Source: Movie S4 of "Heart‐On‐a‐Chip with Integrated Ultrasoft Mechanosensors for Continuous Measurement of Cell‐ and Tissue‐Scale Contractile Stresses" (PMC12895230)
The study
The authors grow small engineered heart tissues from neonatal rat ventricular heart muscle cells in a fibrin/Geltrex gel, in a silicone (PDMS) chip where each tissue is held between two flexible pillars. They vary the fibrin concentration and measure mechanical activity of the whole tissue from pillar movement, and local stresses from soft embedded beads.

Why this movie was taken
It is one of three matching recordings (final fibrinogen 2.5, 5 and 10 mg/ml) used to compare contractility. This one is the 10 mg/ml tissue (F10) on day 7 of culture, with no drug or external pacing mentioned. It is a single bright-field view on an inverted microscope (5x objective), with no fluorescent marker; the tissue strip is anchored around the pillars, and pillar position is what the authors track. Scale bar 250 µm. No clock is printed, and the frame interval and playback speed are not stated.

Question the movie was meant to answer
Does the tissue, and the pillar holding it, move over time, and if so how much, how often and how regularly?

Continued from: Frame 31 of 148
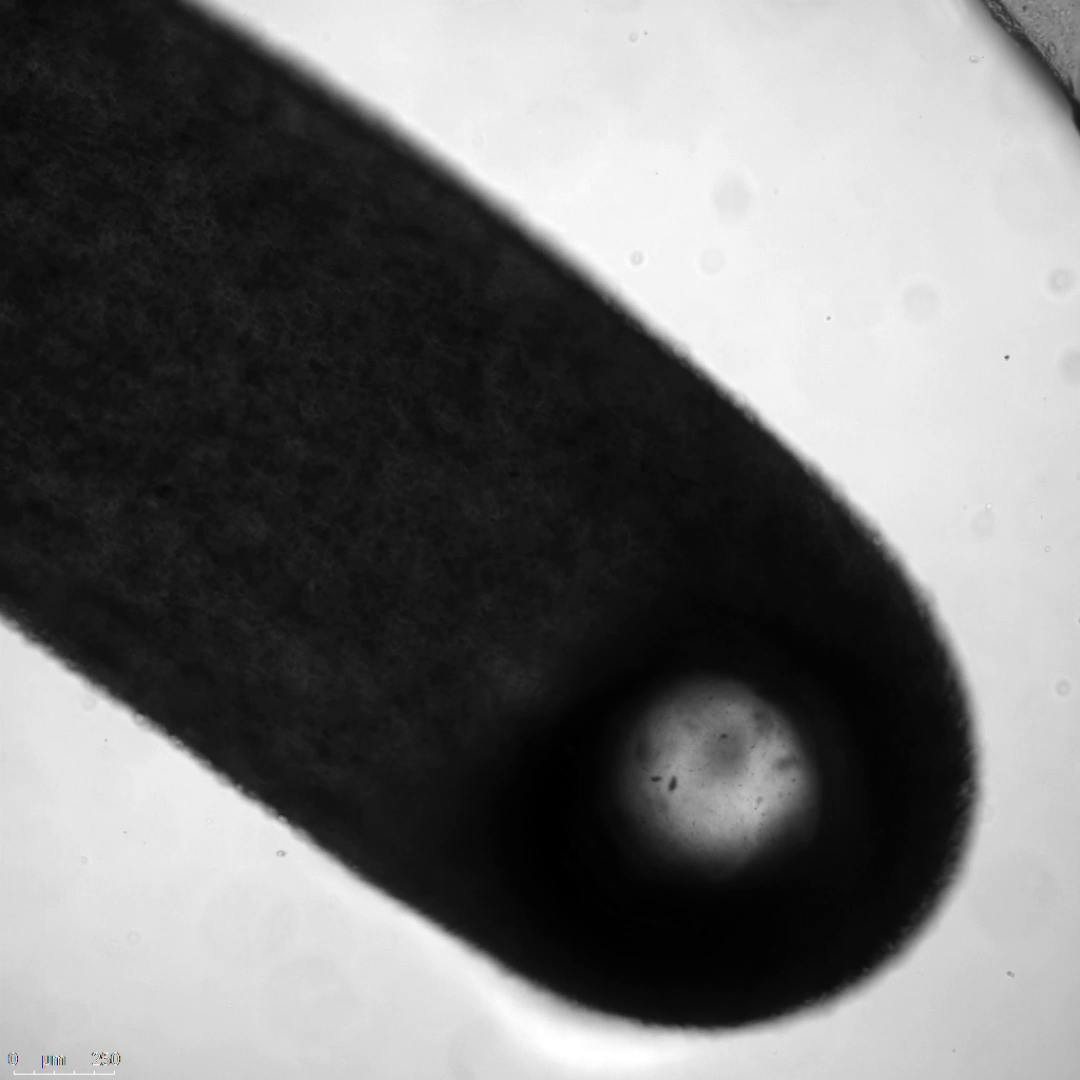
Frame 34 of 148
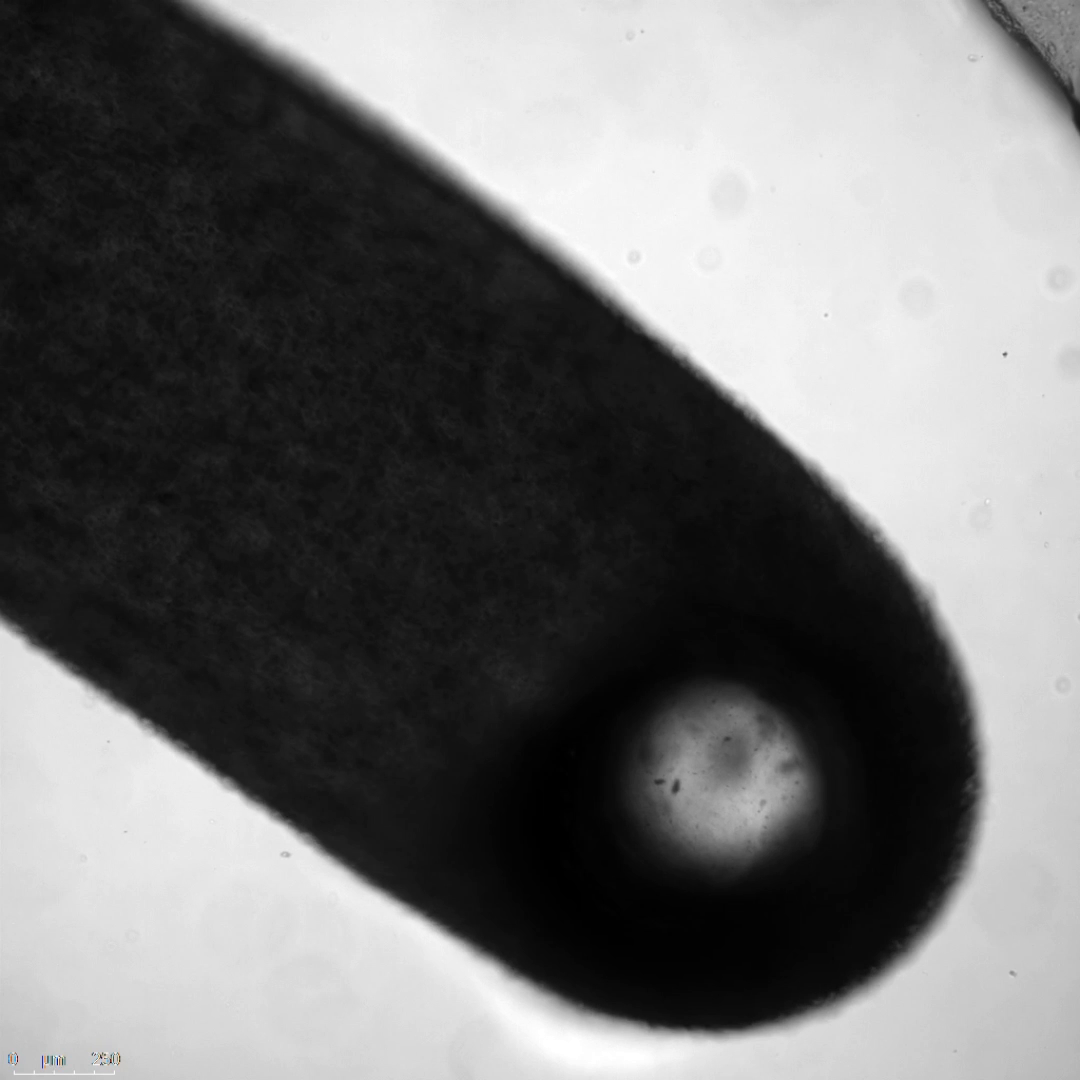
The heart muscle cells have passed the peak of their second contraction and are relaxing, with the bent pillar re-stretching them. The pillar moves outward about 12 µm along its earlier path, some two-fifths of this beat's pull, and the tissue end follows while the chip wall stays fixed. The last step, about 8 µm, is twice the first, as expected when falling cytosolic calcium lets cross-bridges detach and active tension drops below the pillar's restoring force.

The greatest recorded pull was near frame 31, about 30 µm from this beat's start and 35 µm from rest, which matches the first peak within about 1 µm. The force on the pillar depends on how far it is bent, so peak tension was probably about the same as in the first beat, despite the short gap. Calcium release may already have recovered by then; alternatively, a smaller release could have added to tension left from the first beat, and pillar position cannot separate these. The recorded peaks lie about 12 frames apart, supporting repeated spontaneous beating without yet establishing regularity.

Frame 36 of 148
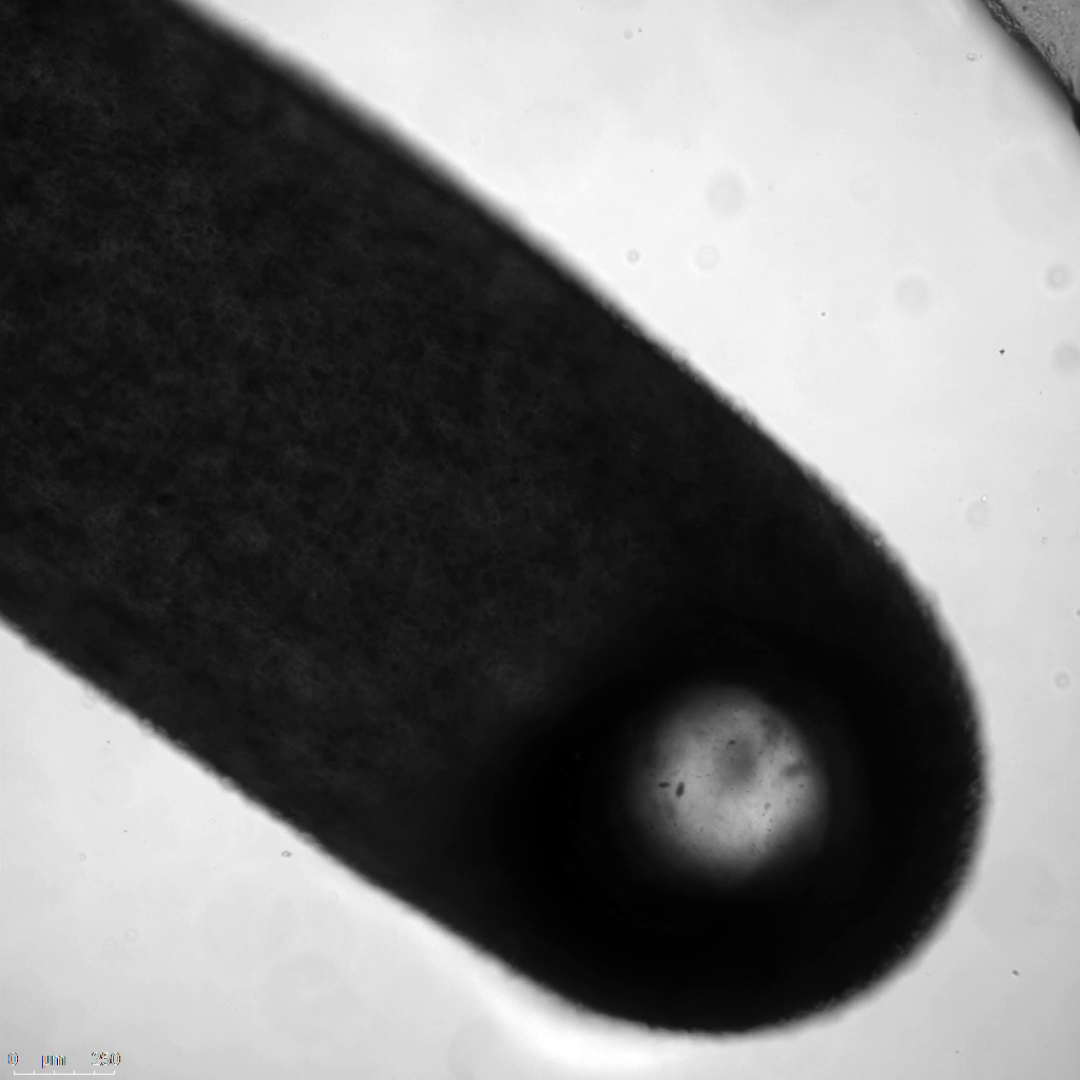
The heart muscle cells continue to relax from the second beat, and the pillar springs back to within about 4 µm of where that beat began. It moves roughly another 14 µm outward in two similar steps, carrying the rounded tissue end with it while the chip wall stays fixed. The return has hardly slowed and has not stopped.

Cross-bridges are probably detaching as the sarcoplasmic reticulum and sodium-calcium exchanger clear cytosolic calcium, leaving the pillar's elasticity to lengthen the cells. The pillar is still about 9 µm short of the resting position it held before the first beat. If it goes on past the second beat's starting point toward that position, the second beat must have begun before the first had fully relaxed, which would favour incomplete relaxation over lasting deformation of the fibrin. The next resting position is the test.

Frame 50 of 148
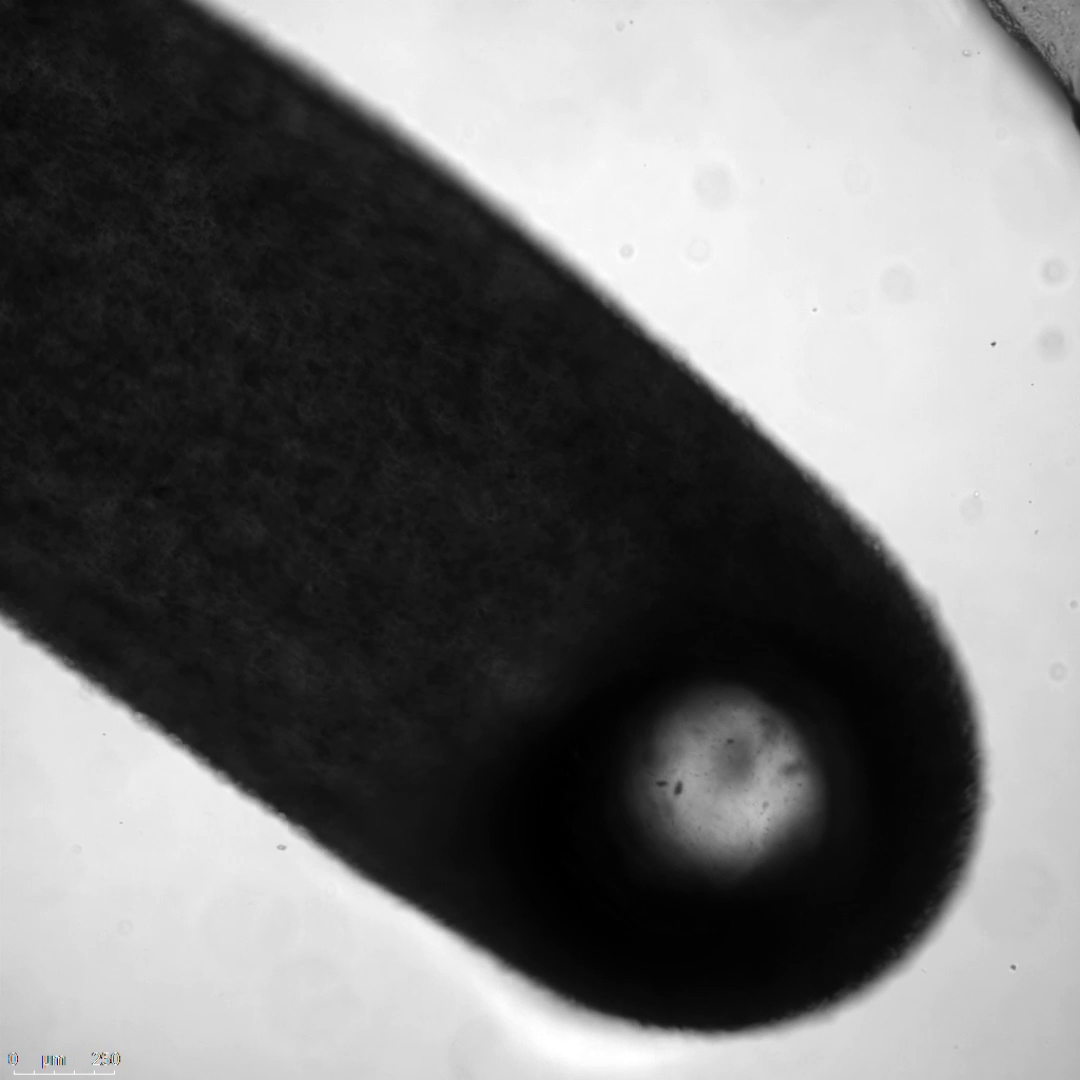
The heart muscle cells finish relaxing from the second beat, rest, and then start a third contraction. The pillar creeps outward another 8-9 µm, ever more slowly, and is still by frames 46-48. The new pull shows at frame 49, and by frame 50 the pillar has been drawn about 15 µm inward, with the tissue end following.

The resting pillar is back, within measurement error, at the position it held just before the first beat and about 5 µm beyond where the second began. This supports incomplete relaxation before the second beat and argues against lasting deformation of the fibrin.

The third onset comes about 22 frames after the second, against 12-13 for the previous interval, so spontaneous activation is irregular so far. The second beat may have been an early one, fired by a competing site or an afterdepolarization, or excitation may simply wander between pacemaking sites; neither is visible. Its peak bend matched the first beat's, so this longer rest tests whether the usual peak can be exceeded; the new peak is not yet visible.

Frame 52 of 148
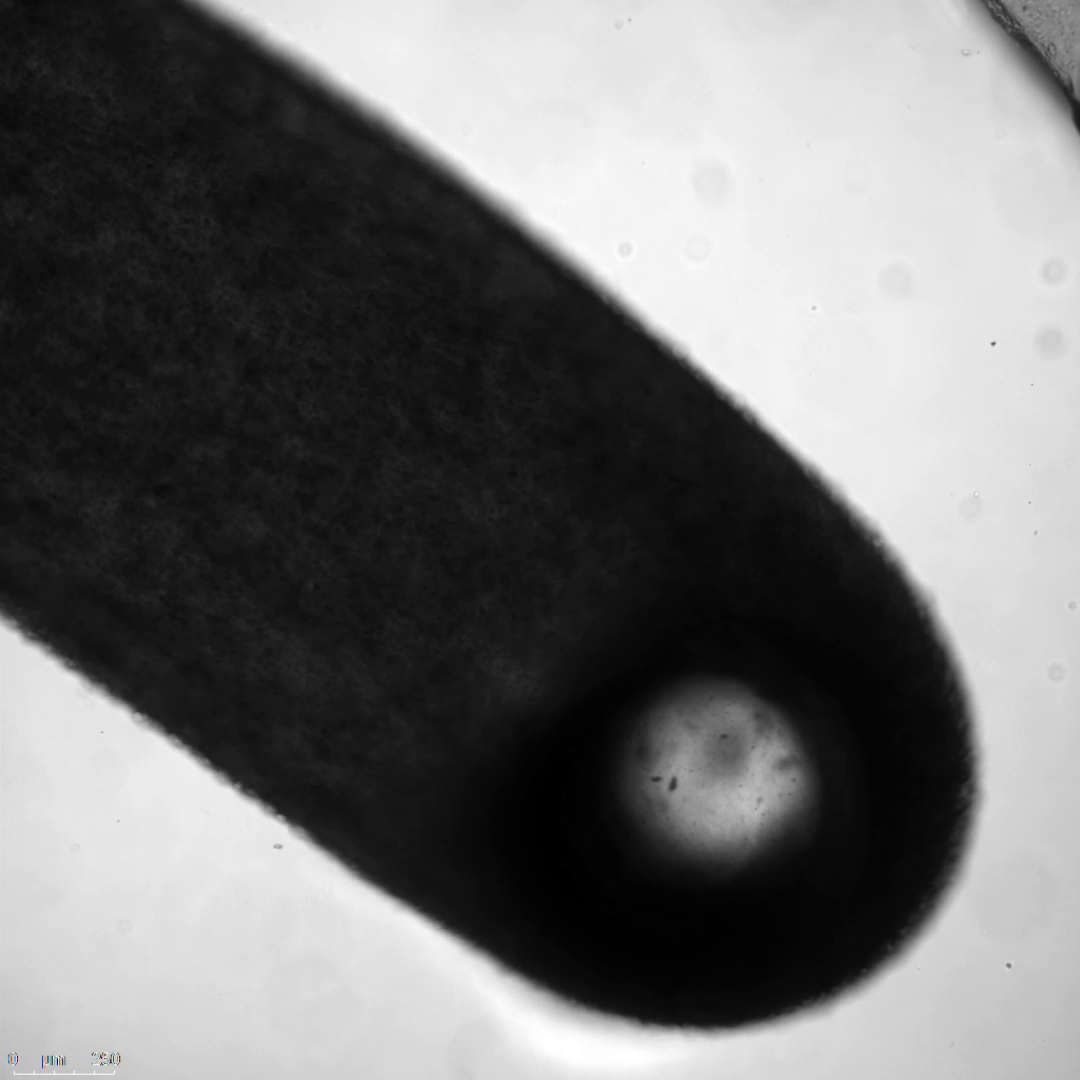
The heart muscle cells are still shortening in their third contraction, confirming that the pull since frame 49 is a real beat. They draw the pillar roughly another 19 µm toward the middle of the strip, and the rounded tissue end follows while the chip wall stays fixed. Nearly two-thirds of this comes in the first frame step, so the pull is slowing as the bent pillar's resistance probably approaches the cells' active tension.

The pillar is now about 34 µm from its resting position, within about 2 µm of where both earlier beats peaked. No reversal is visible, so the peak may still lie ahead. The longer rest has so far not produced a clearly stronger pull. This suggests that the tissue reaches much the same peak tension whether it has rested fully or not, and it gives no support to incomplete recovery of calcium stores as a limit on the second beat.

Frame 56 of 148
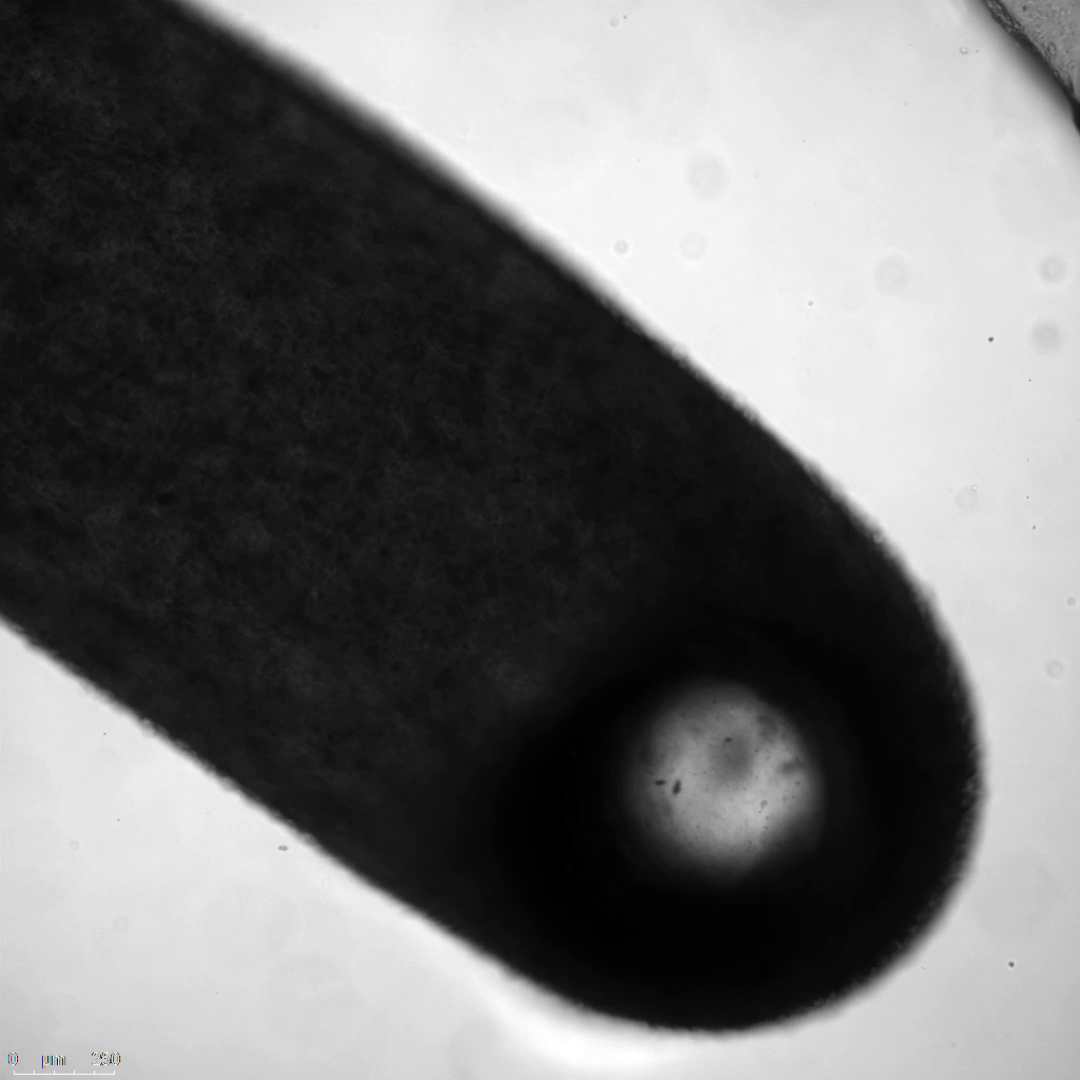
The heart muscle cells reach the peak of their third contraction and begin to relax. The pillar scarcely moves through frame 54, adding about 1 µm of inward pull, then returns outward about 15 µm by frame 56, with the larger part in the last step. The tissue end follows while the chip wall stays fixed. The near-standstill is where active tension and the pillar's elastic pull balance; afterwards cytosolic calcium is probably falling, so cross-bridges detach faster than they form and the pillar re-stretches the cells.

The body of the strip runs ahead of the pillar again. It is farthest toward mid-strip near frame 51 and back at its resting position by frame 56, when the pillar is still more than half pulled. Tissue nearer the pillar probably relaxes later than the more central tissue.

The peak is about 35 µm from rest and matches both earlier peaks within about 1 µm, so all three beats reach similar tension. Recorded peaks now lie about 12 and then 23 frames apart, reinforcing the irregular timing of the onsets.

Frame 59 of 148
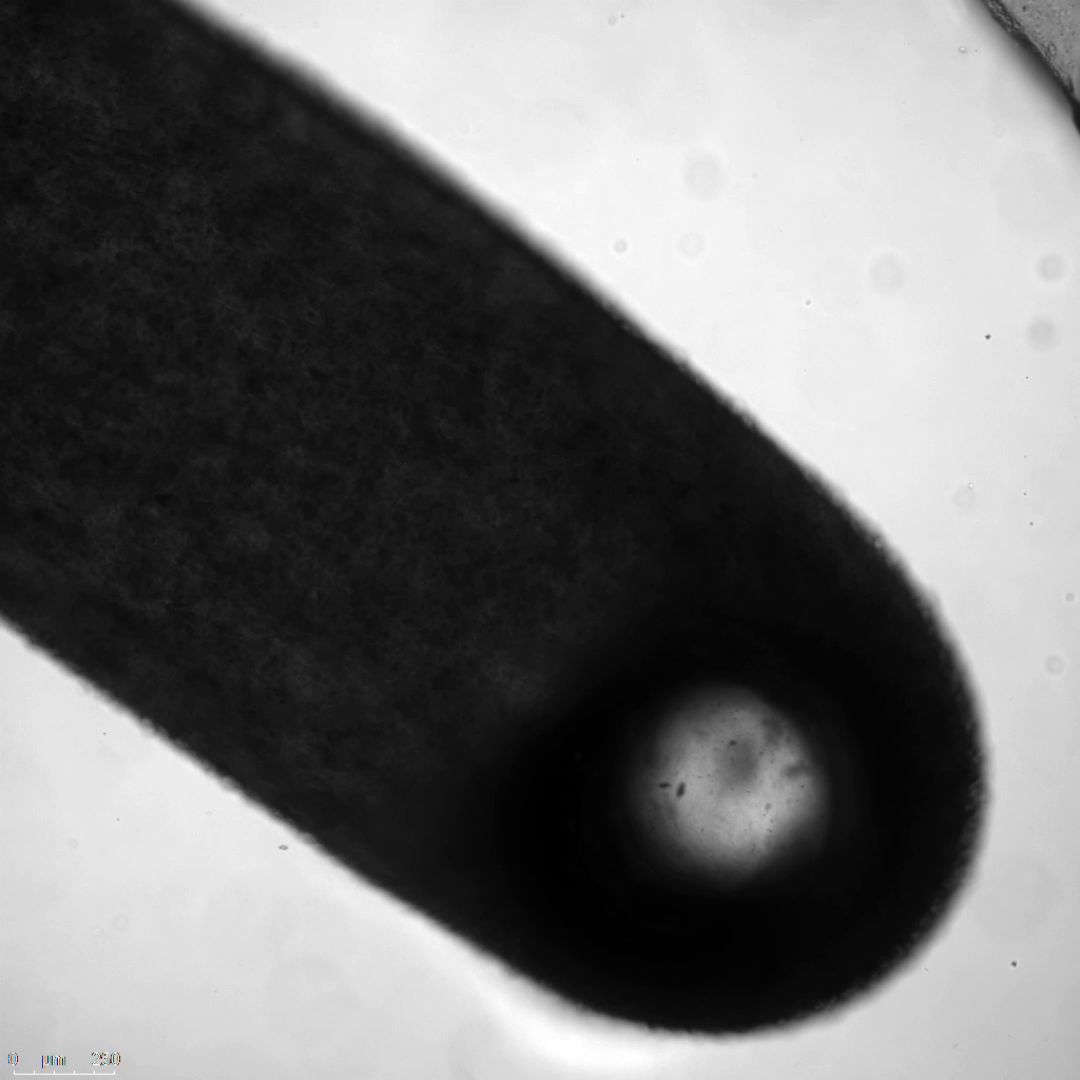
The heart muscle cells have largely relaxed from the third beat, and the pillar has recovered most of its pull. It moves another 13 µm or so outward, about 7-8 µm and then 5-6 µm, so the return is starting to slow. This leaves it about 7 µm short of the resting position before this beat, while the chip wall stays fixed. A particle just beyond the tissue end moves outward with it, consistent with local displacement of fluid by the lengthening strip.

All three beats have lost about three-quarters of their bend by about five frames after their peaks. Relaxation therefore seems similar from beat to beat even though intervals vary, and the peak bends are also alike. Calcium removal and pillar recoil probably work consistently, with the irregularity arising mainly in when the tissue is excited. Remaining cross-bridge tension and viscous drag from the dense fibrin could both slow the final return. The rest length before a fourth beat is still unknown.

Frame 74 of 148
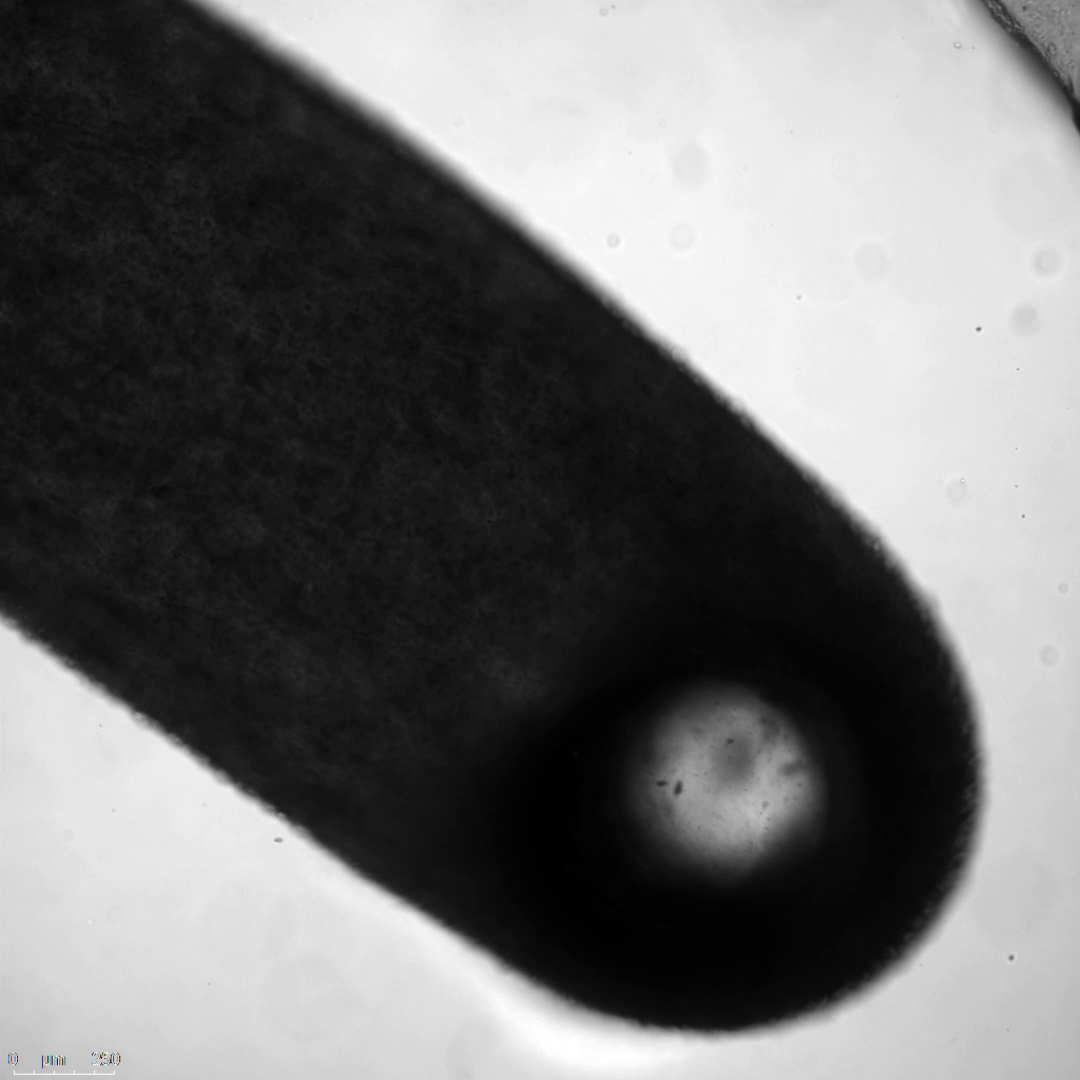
The heart muscle cells complete their relaxation, rest, and then begin a fourth contraction. The pillar creeps outward about 7 µm, ever more slowly, and stays nearly still from about frame 66 through frame 71. It starts inward at frame 72, and by frame 74 it is pulled about 16 µm, with the tissue end following and the chip wall fixed. The regained rest length matches the one before the first and third beats within error, which supports reversible shortening rather than lasting compaction.

The fourth onset comes about 23 frames after the third, following intervals of 12-13 and 22. The last two intervals are nearly equal, consistent with a pacemaking site that was interrupted by an early second beat and then resumed its usual interval. Three intervals cannot prove this, and the site is not visible. The peak of this beat is not yet visible.

Suspended particles keep drifting along the strip while the pillar rests, so a background flow in the medium, rather than contraction, accounts for most of their motion.

